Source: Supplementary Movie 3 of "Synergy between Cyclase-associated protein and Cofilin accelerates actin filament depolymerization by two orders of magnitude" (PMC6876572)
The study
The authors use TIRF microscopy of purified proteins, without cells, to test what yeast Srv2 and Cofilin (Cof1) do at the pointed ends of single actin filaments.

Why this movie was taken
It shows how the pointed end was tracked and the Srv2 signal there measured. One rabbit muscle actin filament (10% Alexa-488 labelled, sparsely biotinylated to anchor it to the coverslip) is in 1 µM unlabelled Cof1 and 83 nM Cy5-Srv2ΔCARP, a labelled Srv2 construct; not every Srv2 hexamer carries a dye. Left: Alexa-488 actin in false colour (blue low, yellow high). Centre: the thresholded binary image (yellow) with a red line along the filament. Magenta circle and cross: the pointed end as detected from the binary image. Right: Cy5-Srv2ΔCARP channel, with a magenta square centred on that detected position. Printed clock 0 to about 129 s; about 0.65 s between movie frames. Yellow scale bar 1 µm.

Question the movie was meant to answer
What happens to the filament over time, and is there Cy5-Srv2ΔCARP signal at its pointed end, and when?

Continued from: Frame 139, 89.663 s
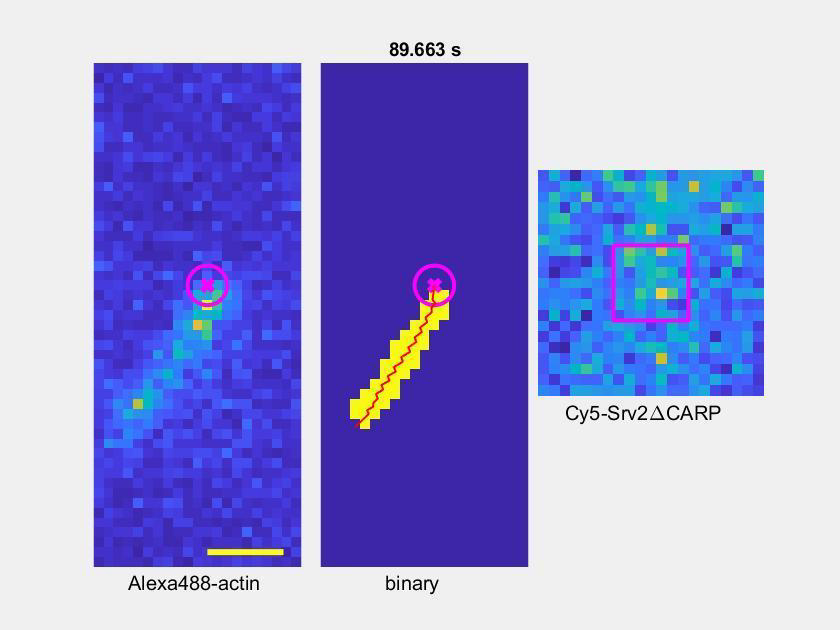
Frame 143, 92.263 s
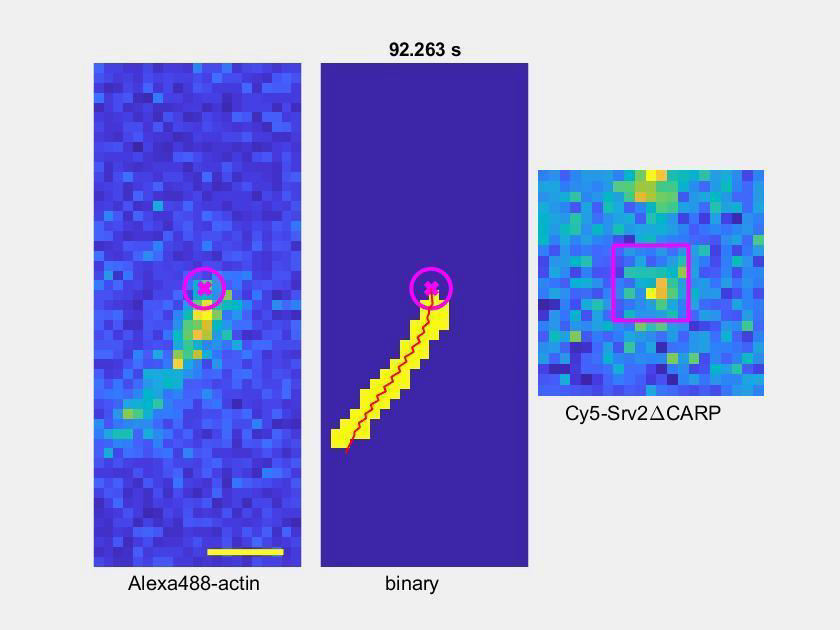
Labelled Srv2ΔCARP is probably back on the pointed end, for about 2 s. A small Cy5 spot appears close to the tip by 90.3 s, is clearest at 91.0 s, weakens at 91.6 s and is compact again at 92.3 s. One hexamer with a blinking dye, or quick exchange of hexamers, would explain this flicker.

The pointed end shows no resolvable loss. Its detected position draws in by about 0.15 µm at 91.0 s, but most of this is regained by 91.6 s. At 91.0 s the Cy5 spot lies about as far beyond the detected tip, suggesting that the dim end was missed. The net 0.06 µm, about 20 subunits, matches the long-term rate but is within jitter.

The far arm is traced longer again, so its apparent shortening at 89.7 s was not severing. The off-filament signal also recurs 1.1–1.4 µm beyond the tip, again supporting surface sticking.

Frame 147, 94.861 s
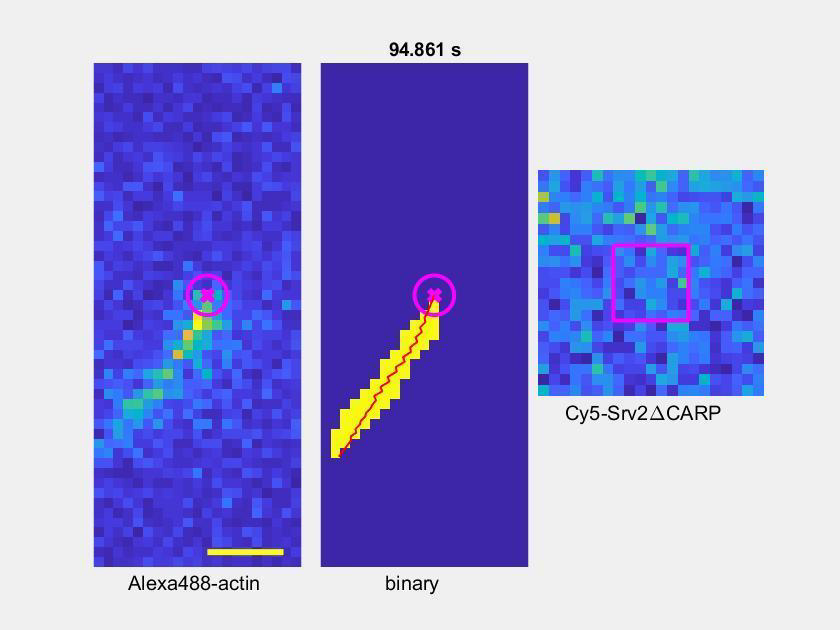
Labelled Srv2ΔCARP keeps exchanging at or near the pointed end, and it is gone again by 94.9 s. The spot seen at 92.3 s is lost by 92.9 s, a compact one is back at 93.6 s, and it is brighter at 94.2 s. The last two lie 0.2–0.3 µm to one side of the detected tip, which itself wavers sideways, so binding at the dim end is probable rather than certain. Together with the preceding flicker, this could be several short visits, or one hexamer whose dyes blink.

The pointed end finishes about 0.1 µm further in, some 35 subunits. Steady loss at 8–9 per second predicts just over 20, so the shift is compatible with continued depolymerisation but within jitter.

The filament's middle fades at 94.2 s but is continuous at 94.9 s, so Cof1 has not visibly severed it. The very intense Cy5 patch over 1 µm beyond the tip at 94.2 s is gone 0.65 s later, probably a cluster touching the glass briefly rather than one stuck molecule blinking.

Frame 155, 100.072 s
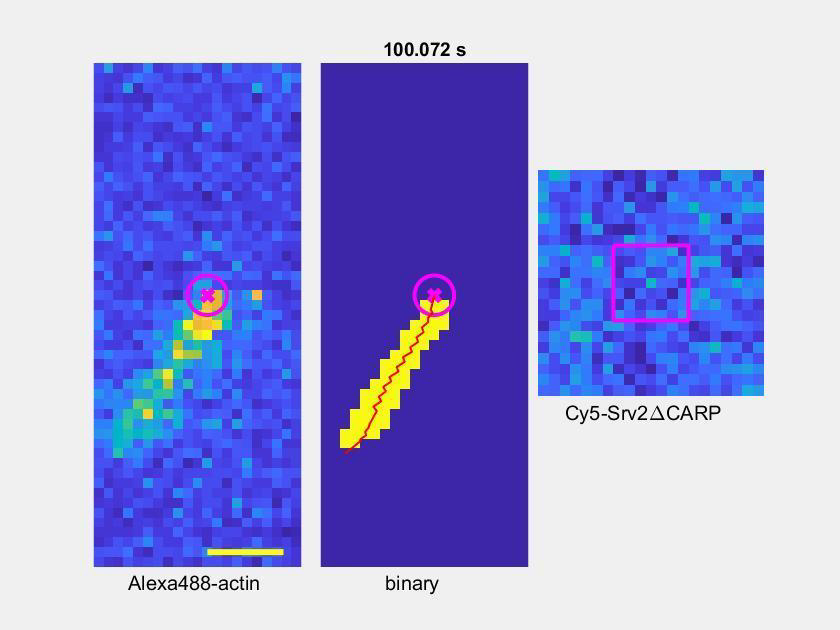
Labelled Srv2ΔCARP makes one probable visit to the pointed end, but the end does not measurably shorten. The tip has no clear Cy5 spot at 95.5 s, an ambiguous weak signal at 96.8 s and none at 97.5 or 98.1 s. A compact spot appears on the tip at 98.8 s and is still there at 99.4 s, when it lies about 0.2–0.3 µm to one side of the detected tip, toward the side where the bright actin end also lies. The tracker was probably slightly off the true end in that moment. By 100.1 s the spot is gone, after at least 0.65 s, through release or a dye dark state.

The pointed end moves out by about 0.1 µm at 97.5 s, returns, and finishes where it began. Loss at 8–9 subunits per second would remove about 45 subunits, or 0.12 µm, similar to the jitter, so a pause and continued slow loss cannot be separated.

The filament bends and straightens but stays continuous. The lone bright actin pixel beside the tip at 100.1 s is probably noise, not a piece severed by Cof1.

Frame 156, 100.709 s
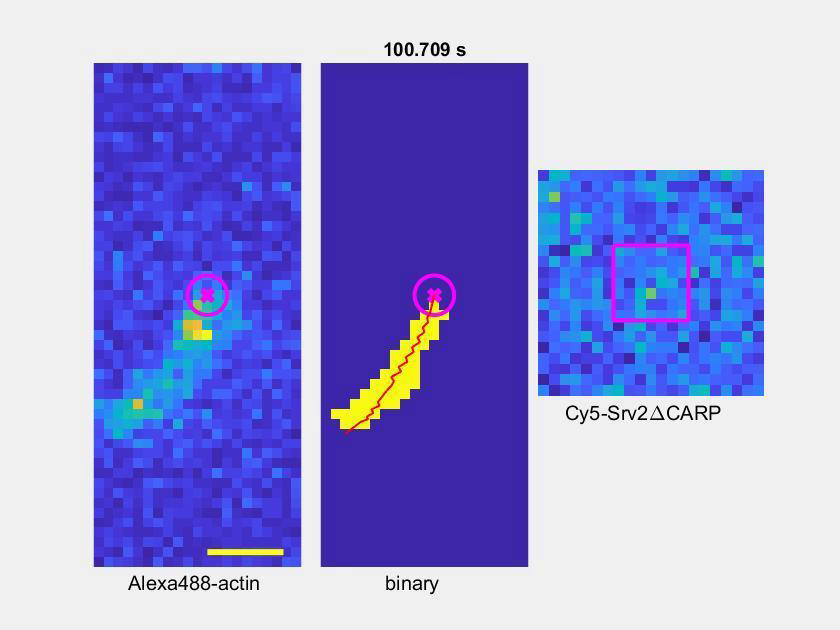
The pointed end shows no measurable loss over this single 0.64 s step: its detected position is unchanged, and the five or six subunits expected at the long-term rate would shift it by only about 15 nm. The last 0.3 µm or so of actin is dimmer, with a thinner threshold trace. Losing that whole stretch would require over 100 subunits in one step, so a thermal lift away from the glass or noise is more likely.

Labelled Srv2ΔCARP is not convincingly bound. One slightly bright Cy5 pixel lies near the tip, but a similar one sits well away from the filament, so this could be noise. An undyed hexamer could still be there.

The filament's free arm swings by nearly 0.3 µm and the filament bends, which probably explains some of its slightly shorter trace. It stays continuous, without visible Cof1 severing. The lone actin pixel beside the tip has vanished, as expected for noise.

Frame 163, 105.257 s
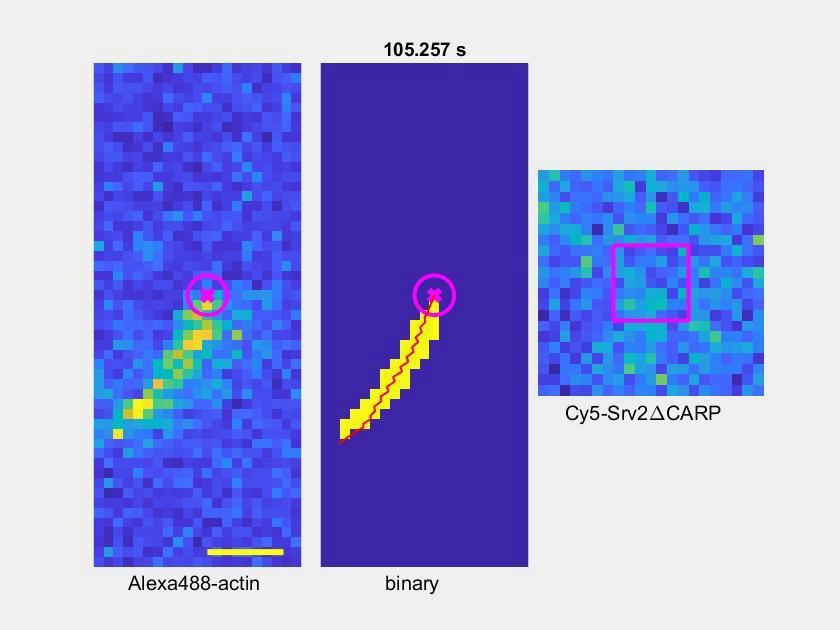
The pointed end has probably paused. It wanders by no more than about 0.13 µm, mostly sideways, and ends where it was at 100.7 s. Over this interval alone, loss at 8-9 subunits per second would remove only about 0.1 µm, within jitter. The tip has held since 94.9 s, however, when about 90 subunits, or 0.24 µm, should have gone, so slow or bursty loss now explains the record better than a steady rate.

Labelled Srv2ΔCARP is seen at the end at most once. Isolated Cy5 pixels at 101.4 s are narrower than a real spot and probably noise. A small spot at the tip at 103.3 s, gone at 104.0 s, may be a brief visit, and the weak, spread-out signal at 105.3 s is ambiguous. Few visits during the pause would fit Srv2-dependent loss, but earlier bright stays without retreat and undyed hexamers prevent that conclusion.

Actin brightens again up to the tip, supporting lift or noise for the earlier dimming. The filament, still unsevered, traces about 2.3 µm, roughly half its starting length.

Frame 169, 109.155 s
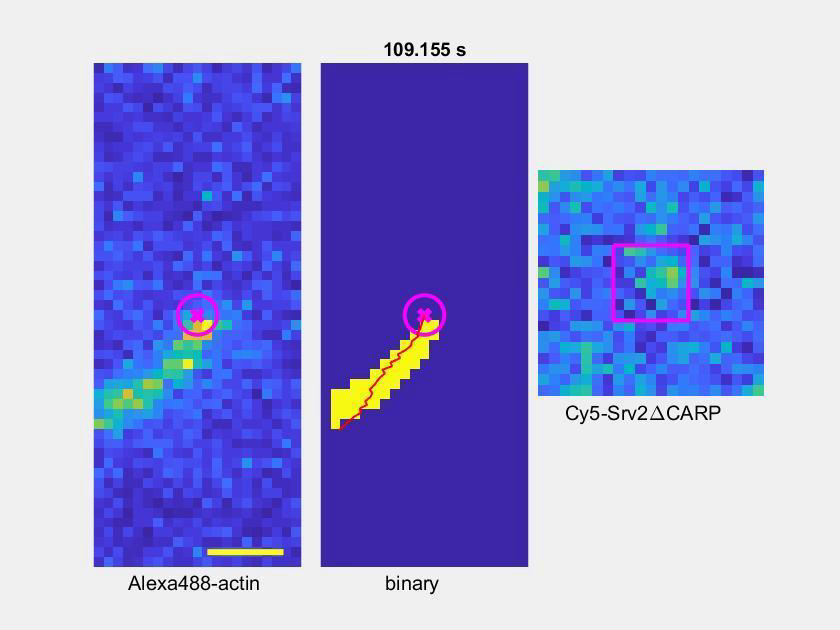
The pointed end moves inward again, ending nominally 0.29 µm further in, or roughly 105 subunits. Most of this comes as one 0.2 µm step by 105.9 s, partly sideways, then the tip holds within jitter until 108.5 s and draws in again at 109.2 s. Some 70 subunits leaving in 0.65 s is implausibly fast, so the first step probably combines real loss with earlier tracking error and thermal motion. Averaged from 94.9 s, the loss is about 4 per second up to 108.5 s and 7 if the last position is taken literally, still below the long-term rate.

Srv2ΔCARP is probably back: a compact Cy5 spot sits near the tip at 107.2 s, weakens through 108.5 s and brightens slightly at 109.2 s. It then lies about 0.3 µm to one side, where dim actin extends past the detected tip, so the last retreat may be overestimated. The first retreat precedes visible binding. The far arm, swinging to the edge of the crop, makes length unreliable; no severing is visible.

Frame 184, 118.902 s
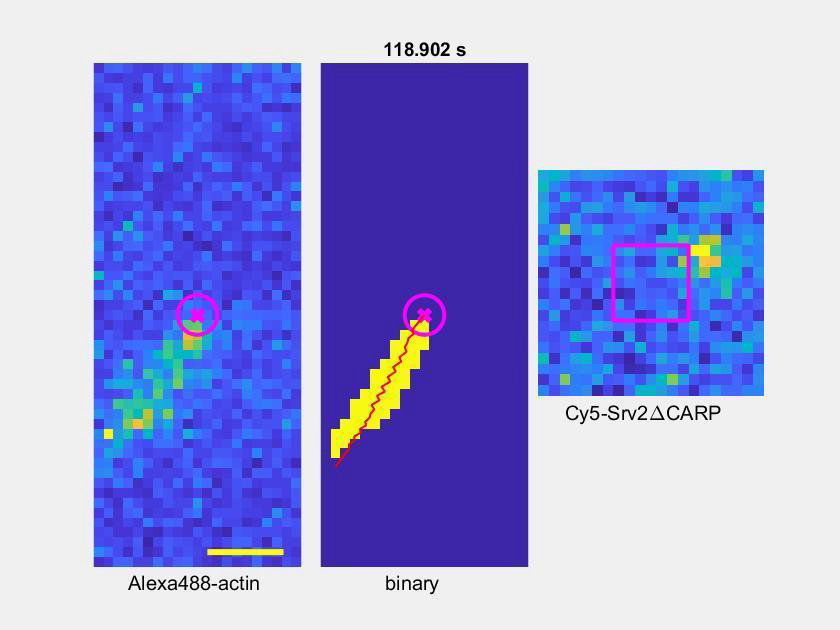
The pointed end shows no net loss over nearly 10 s, when some 80 subunits, or 0.2 µm, would be expected at the long-term rate. The detected tip is about 0.1 µm further out by 110.5 s, so part of the retreat at 109.2 s was indeed overestimated, as I suspected. It holds there until 117.0 s, then draws back about 0.13 µm. From 110.5 s the loss averages perhaps 4 subunits per second, still barely above jitter, so depolymerisation is slow or paused.

The Srv2ΔCARP seen near the end brightens there at 110.5 s and is gone by 112.4 s. The tip holds still around this visit, so binding again brings no visible retreat. A small spot at 117.0 s, just inside the tip, may be a brief visit preceding the last retreat; that link is only a guess.

The brighter spot about 0.65 µm away, where there is no visible actin, stays fixed on the glass as the tip recedes and is probably surface-stuck. The far arm traces longer again, with no sign of severing.

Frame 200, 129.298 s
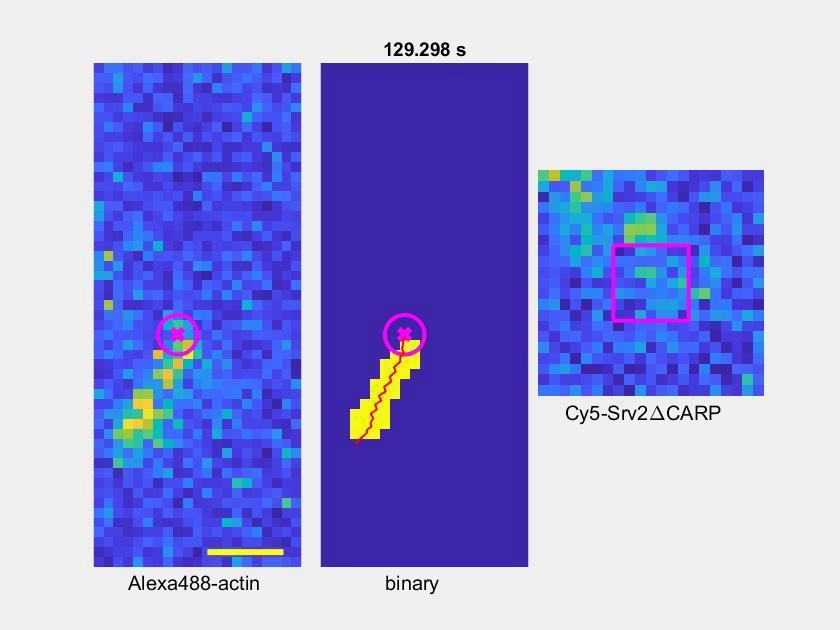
Srv2ΔCARP makes a clear visit as the pointed end loses another stretch of subunits. A compact Cy5 spot, separate from the glass-bound one, sits on the tip at 119.6 and 120.2 s and is gone by 120.9 s. The detected tip draws in by about 0.13 µm over those moments, and the retreat continues after the spot has left, to about 0.35 µm by 122.2 s. Timing is suggestive, but one overlap does not show that this hexamer removed the subunits. Weak signals at 122.8 and 124.1 s may be further brief visits.

After 122.2 s the detected position wavers by 0.1–0.2 µm, because dim actin often extends 0.2-0.3 µm to the side of it. The nominal 40 subunits per second up to then is therefore probably too high. Over the whole 10 s the loss is nearer 10 per second and need not include a pause. The long-term average stays near 8 per second, far above typical spontaneous pointed-end loss.

The fixed glass-bound spot is gone by 122.2 s, and the faint patch about 0.65 µm beyond the tip at 129.3 s is off the filament. About 1.5-1.9 µm of filament remains, without visible Cof1 severing. Overall, Srv2ΔCARP visits a shrinking end repeatedly, but visits and loss are not matched event by event. Undyed hexamers could explain this; this movie alone cannot separate Srv2's effect from Cof1's.

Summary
Actin filaments normally lose ADP-actin slowly from their pointed ends, at a few tenths of a subunit per second in other work. Cof1 binds filament sides, and Srv2 hexamers can bind cofilin-actin through their helical-folded domains; in the mammalian protein this domain docks on the pointed end of actin and speeds loss from cofilin-decorated filaments about 30-fold [PMC6876575]. Here they probably help subunits leave the end, although Cof1 is invisible.

Over 129 s the pointed end retreats about 2.7–2.8 µm, leaving 1.5–1.9 µm of an initially 4.5 µm trace. That is roughly 1,000 subunits, averaging 8 per second. The retreat is close to a straight line, with modest unevenness. The end withdraws at nearly 30 per second from 27.3 to 31.8 s, slows to about 4 per second from 43 to 55 s, recedes again to 89 s, and nearly holds from 94.9 to 105.3 s before further retreat. Tip jitter near 0.1 µm and dim ends blur individual steps. Labelled Srv2ΔCARP comes and goes, with most visits lasting from about half a second to 2 s. The filament stays continuous, without visible severing, so shortening fits loss from the end.

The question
The filament clearly shortens from its pointed end, as the detected positions at 0, 25.3, 74.7, 100.1 and 129.3 s show. Cy5-Srv2ΔCARP does appear there, but intermittently: clearly at 7.1, 9.7–11.0, 13.0–14.3, 23.4–24.7, 31.8–33.1, 42.2–42.9, 44.8, 53.9–56.5, 64.3–65.6, 110.5–111.1 and 119.6–120.2 s, with weaker or probable visits between, such as 27.9–28.6, 47.4–49.4, 76.0, 90.3–94.2 and 98.8–99.4 s. Signal above background is present in about four of ten exposures, against one in twenty at matched positions away from the tip. It is most frequent from 44 to 57 s and sparser after 78 s. The end often looks empty, including at 0, 74.7 and 100.1 s, but undyed hexamers and dark dyes could hide occupancy. Visits and retreats do not match event by event: average loss is near 8 per second with or without visible Srv2. This movie has no filament lacking Srv2. In the same paper's Movie 1, with full-length unlabelled Srv2, a filament in Cof1 alone loses only about 1 subunit per second and one in Cof1 plus 0.5 µM Srv2 loses nearly 30, so the rate here probably depends on Srv2 as well as Cof1. One filament per condition, with a different Srv2 form and dose, is not a matched control.

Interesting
Loss may come in faster and slower stretches. The end may pass through stretches with different Cof1 coverage, or meet surface anchors. I am moderately sure of the 27–32 s burst and the 95–105 s slow stretch, but the cause is a guess. Labelled Cof1, varied biotin density and many filaments would test it.

Bright Srv2ΔCARP can occupy the end with little shortening, and the 33.1 s spot vanishes within 0.65 s. A hexamer or cluster might bind unproductively and leave as a unit. Mammalian N-CAP stays at pointed ends for about 0.4 s [PMC6876575], so many visits may be too short for movie frames 0.65 s apart to catch. I am moderately sure of the uncoupling, less of the unit release. Faster imaging, near-complete labelling and bleaching-step counts would help.

Cy5 signal recurs beyond the receding end from about 56 s. Many of these spots scatter along roughly half a micrometre of the strip where the filament once lay, but others, such as the one fixed beside the end at 117–121 s, lie off it, and no actin above background is visible there. Surface sticking remains likeliest; binding to actin remnants left at anchors is possible, with low confidence. Imaging with more heavily labelled actin, and bare-glass controls, could distinguish them.

